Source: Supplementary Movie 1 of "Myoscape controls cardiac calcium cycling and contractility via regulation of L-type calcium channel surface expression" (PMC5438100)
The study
The authors picked Myoscape (also called FAM40B or STRIP2) from a database search for transcripts found mainly in heart, and test what it does in heart muscle cells, zebrafish embryos and mice.

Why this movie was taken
It is part of the zebrafish knockdown test. Embryos were injected with a morpholino (4 ng) against the exon 2/intron 2 splice site of zebrafish Myoscape; a companion movie shows embryos given a control morpholino. This file is taken to be the knockdown embryo, from its caption and file order; no label is visible in the two frames seen. It is a single-panel video microscopy view of the heart region of a live embryo at 48 hours post fertilization, apparently in transmitted light, with no fluorescent marker mentioned. Embryos were kept in phenylthiourea to prevent pigmentation. The file has 291 frames; frame interval, playback speed and scale are not given, and no clock or scale bar is visible in the frames seen.

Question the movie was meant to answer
What do the heart and its beating look like in an embryo with Myoscape knocked down?

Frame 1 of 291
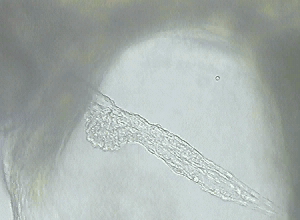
The heart of this 48-hour zebrafish embryo hangs in the fluid-filled pericardial cavity, anchored at its venous end beside the yolk and at its arterial end beneath the head. At this age a normal heart has looped, so that a thin-walled atrium and a thicker ventricle lie nearly side by side. Calcium entering the cardiomyocytes at each action potential triggers sarcomere shortening, and the two chambers contract in sequence to drive blood forward. The morpholino should disrupt splicing of Myoscape, a heart-enriched transcript, to test whether the heart needs it for form or for pumping. Zebrafish embryos get enough oxygen by diffusion to survive days of poor circulation, so even a failing heart can be filmed.

This heart is already abnormal: it is drawn out into a narrow, almost straight tube across a hugely swollen pericardium, with a compact rounded end, probably the ventricle, and a long tapering part, probably the atrium, stretched toward the yolk. Such edema and stretching usually accompany weak cardiac output in zebrafish, though the swelling itself can pull a heart straight, and morpholino toxicity can look similar. No blood-filled lumen is obvious. One still cannot show rate, strength or rhythm; the following frames must.

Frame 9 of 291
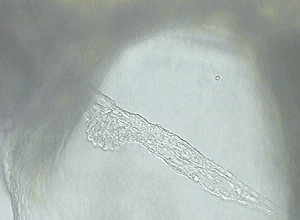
The heart shows no beat over this interval. Neither the rounded, probably ventricular end nor the long, probably atrial tube narrows and refills, no contraction wave passes along the walls, and the tube's outline stays where it was. No blood cells can be seen moving through a lumen.

A normal heart at this age beats roughly two to three times a second, so if playback is near real time, these few frames should catch much of a cycle. The frame interval is unknown, however, so this could be a long diastolic pause in a slow heart, a contraction too weak to see, or arrest. Lost pacemaker firing, failed conduction or poor sarcomere shortening could each leave the walls this quiet, and stretching by the edema could weaken them further. A longer stretch is needed to tell slow beating from none.

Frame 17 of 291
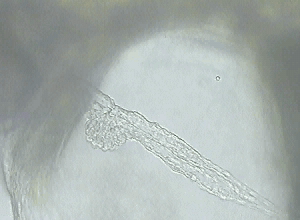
The heart now appears to twitch, which makes complete arrest less likely. After staying still for nearly the whole interval, it changes abruptly at the end: the rounded, probably ventricular end becomes slightly more compact, the notch beside it sharpens, and the adjoining tube narrows and is drawn toward it. The particle in the pericardial fluid barely moves, so this is not simply drift of the whole embryo.

Probably an action potential has released calcium onto the sarcomeres, and the rounded end is shortening against its arterial anchor, tugging the stretched tube along. The tube's narrowing could be its own contraction or passive stretching, so the order of chamber activation is unclear. The quiet before it fits a diastolic pause. The shortening is small and no blood cells visibly move, suggesting little ejection, though relaxation has yet to be seen and one twitch gives no rate.

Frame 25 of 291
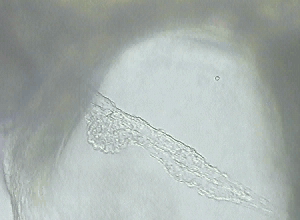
The heart now goes through shortening and the start of release, so it is beating, though weakly. The twitch deepens over about four frames: the rounded, probably ventricular end shortens lengthwise by roughly 15% while growing deeper, so its outline loses little area. It drags the tube toward its arterial anchor by about two fifths of the tube's width. The yolk-side tube lengthens and narrows meanwhile, as a passively stretched sleeve would, although an active squeeze there is not excluded. This mechanical response argues against arrest.

The tube fills just beside the rounded end, and by the end of the interval that fullness has moved along it toward the yolk, with narrowing behind it. This is opposite to forward flow. At the same time the rounded end slackens, loses its sharp notch and slides past its resting place toward the yolk. Fluid may be pushed back through an incompetent atrioventricular junction, or the tube wall may be contracting in a late, reversed order; without visible blood cells these cannot be separated. Much of the effort seems to move the heart rather than empty it.

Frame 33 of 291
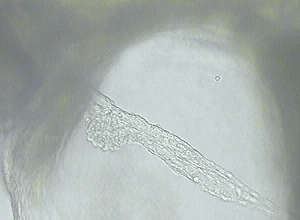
The beat is still running for most of this interval. The fullness in the tube travels on into its yolk-side end within a few frames, leaving the stretch near the rounded end slightly narrower. The long, probably atrial tube is now shifted toward the yolk beyond its resting place, with its yolk-side part short and full. It creeps back lengthwise, but stays displaced sideways until the last two or three frames, when the whole heart returns to its resting line.

The travelling fullness fits fluid pushed backward from the junction toward the yolk. The delay before the tube regains its line fits muscle of the yolk-side tube shortening late and then relaxing. Recoil of stretched tissue could begin the swing, but should not hold the tube away from rest for long. The rounded, probably ventricular end changes shape little meanwhile, and no blood cells visibly cross the junction.

Only a second twitch will show whether the pacemaker is regular; without a frame interval, the true rate remains unknown.

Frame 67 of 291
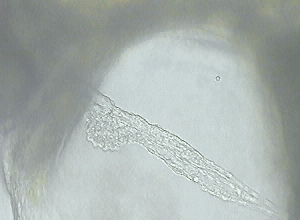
The heart beats again and returns to the same resting shape, so its pacemaker is still firing and the earlier twitch was not a one-off. After about 16 quiet frames, the rounded, probably ventricular end shortens, the notch beside it sharpens, and a granule on the tube wall is pulled toward the arterial anchor while the tube fills beside the junction and slims nearer the yolk. That fullness then travels along the tube to its yolk-side end, carrying the granule past its resting place before it settles back.

The same junction-to-yolk sequence in two beats points to fluid pushed backward or to late contraction of the probably atrial wall. Some regurgitation is normal before valves form, with retrograde flow for about a third of the cycle in control embryos (PMC2773122), so backflow alone is not the defect. The rounded end hardly loses area and no blood cells visibly advance, so the beat still seems to move the heart more than empty it.

The two twitches start 34 frames apart, and each active phase fills about half of that. If playback is real time at 25 to 30 frames per second, the heart beats a little under once per second, slow for this age; the companion control heart beats about every 12 frames. Two beats cannot establish regularity.

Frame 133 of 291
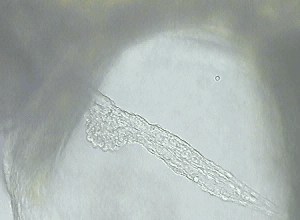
The heart beats twice more in the same weak way and settles back to the same stretched shape, so its pumping has neither recovered nor visibly worsened. In each twitch the wall near the junction buckles as the rounded, probably ventricular end shortens. That fits cardiomyocytes shortening the heart lengthwise rather than squeezing its contents out.

The fullness in the tube takes the same course each time: it appears beside the junction while the yolk-side part slims, then travels to the yolk before the tube evens out. Fluid is probably being pushed back through an atrioventricular junction that holds back little, though late contraction of the tube or recoil could help to move it. No blood cells visibly advance.

The active phase takes about half of a cycle lasting roughly 32 to 34 frames, so pacing is fairly steady, with a quiet phase as long as the beat itself. Recurring, similar twitches point to weak mechanical output alongside slow pacing, not simply to a lost pacemaker.

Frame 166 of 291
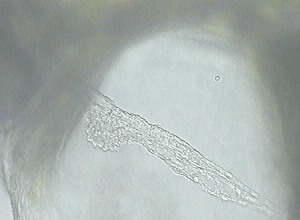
The heart's working state is unchanged: one more weak twitch interrupts the quiet phase, and the same stretched tube returns inside an equally swollen pericardium. The rounded, probably ventricular end shortens, its notch deepens and the tube fills beside the junction. That fullness then runs toward the yolk, and the wall granule swings past and returns almost exactly to its resting place.

The pull on the granule differs by only a few percent from earlier beats, so excitation reaches the muscle each time with much the same mechanical result, without alternating strong and weak beats. The return to one resting shape fits relaxation between beats, although elastic tissue would help restore it and calcium is not reported here. What looks deficient is useful force: the rounded end loses little area and no blood cells visibly advance. Weak sarcomeres, poor filling or the stretched geometry could each explain that, and this movie cannot separate them.

The twitch comes on time for a cycle of about 33 frames. Neither the edema nor the resting shape visibly worsens, so this is probably an established defect rather than a collapse under way.

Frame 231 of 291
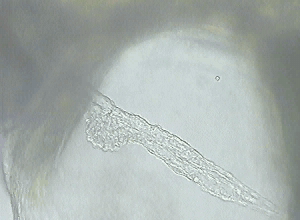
The heart is still in the same weak, slow working state: the resting tube is as stretched as before, the edema is unchanged, and the wall granule is almost exactly where it was. Two twitches come and go, 32 frames apart, each filling about half a cycle, so neither recovery nor progressive failure is visible.

Each twitch begins with a sharper notch and a pull on the granule, as the rounded, probably ventricular end shortens. The yolk-side tube lengthens and slims almost at once, while the tube fills beside the junction and its wall buckles. The slimming could be an atrial contraction starting with the ventricle, but the pull from the rounded end would stretch and slim the tube in the same way. The fullness then runs to the yolk, where the tube shortens and refills, so any forward push is largely undone. In other zebrafish hearts the action potential starts in the atrium and crosses slowly to the ventricle (PMC4161048), so this rounded-end-first order may mean reversed or nearly simultaneous activation, though movement alone does not show where excitation starts.

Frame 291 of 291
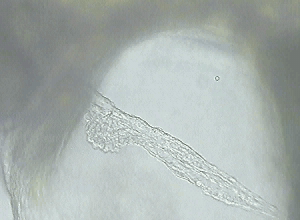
The heart ends the movie still beating in the same slow, weak way, after two more twitches 32 frames apart. It is caught partway through the second: the fullness in the tube has just reached the yolk-side end, and the wall granule lies beyond its resting place toward the yolk. A similar shape occurs about 32 frames earlier and gives way to rest within a few frames, so pacing is steady. That makes randomly failing pacemaker activity unlikely, although the true rate remains unknown.

In both twitches the rounded, probably ventricular end shortens as the tube fills and buckles beside the junction. The fullness then moves toward the yolk, with slight narrowing behind it. The repeated course again suggests backflow or a late, reversed contraction of the tube, with no visible blood cells to decide between them.

Excitation therefore still produces contraction, but little apparent ejection, in an edematous, unlooped heart. That would fit a need for Myoscape in contractility, but weak sarcomeres, altered calcium handling, stretching by edema or morpholino toxicity could all contribute; quantified control embryos and rescue would be needed.

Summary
The heart in this embryo is stretched almost straight across a hugely swollen pericardium, with a compact, probably ventricular end near the arterial anchor and a long, probably atrial tube running to the yolk. It is quiet until about frame 16, then contracts. Nine beats start near frames 17, 51, 85, 117, 151, 183, 215, 248 and 280, so excitation recurs every 32–34 frames, and each active phase lasts about 16 frames, half the cycle.

Every beat follows the same course. The rounded end shortens lengthwise by about 15% and deepens, dragging the tube toward the arterial anchor while the yolk-side tube lengthens and slims. Fullness then appears beside the junction and travels to the yolk in about six frames. The tube swings past its resting place toward the yolk and stays shifted sideways until the beat ends. No blood cells visibly advance. Edema and resting shape do not visibly change, so the defect looks established, with neither recovery nor collapse.

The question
The movie answers the descriptive question well for one embryo. In the presumed knockdown embryo the heart is unlooped, thin and stretched, with severe pericardial edema (frames 1 and 291). The companion control heart is compact, visibly filled with blood and enclosed in a small pericardium; no such blood color is evident in the knockdown heart. The control beats about every 12 frames, so the knockdown heart beats roughly 2.7 times more slowly if both were filmed alike. Every sixth frame repeats the one before in nearly all of both files, as when 25-frame-per-second video is stored at 30. If so, the rates are about 55 and 147 beats per minute, the latter reasonable for this age. Rhythm is regular, but the rounded end loses little area (compare frames 14 and 21). Useful pumping is probably poor, though output was not measured and a lumen is not clear. One knockdown and one control embryo, without rescue, cannot show that Myoscape loss caused this.

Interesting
First, fullness runs backward, from the junction to the yolk, in all nine beats (for example frames 21 to 27), and the yolk-side tube shortens only after the rounded end. The late shift past rest is mostly a sideways and yolkward movement of the whole tube, not a thinning. Elastic recoil should be damped at this scale, so backward-pushed fluid or late, reversed contraction of the tube seems likelier. Some backflow is normal before valves form (PMC2773122), but excitation normally runs from atrium to ventricle (PMC4161048). I am confident of the sequence, less of its cause. Voltage or calcium imaging with chamber markers could show where each beat starts.

Second, nearly uniform intervals coexist with small contractions, and the pull on the tube varies by only a few percent between beats. Slow firing and weak output therefore look like steady states rather than intermittent failure. I am confident of the regularity, but slow pacing could come from the pacemaker or from blocked conduction. Voltage mapping, alongside controls and rescue, would test this.

Third, the rounded end has a scalloped, cobblestone-like outline (frames 1 and 17). Its cells may be rounded up, poorly flattened or crowded in a collapsed chamber; attached epicardial precursors are another possibility. My confidence is low. Membrane, sarcomere and epicardial markers could identify the cells, and relieving the edema could test whether their shape is secondary.

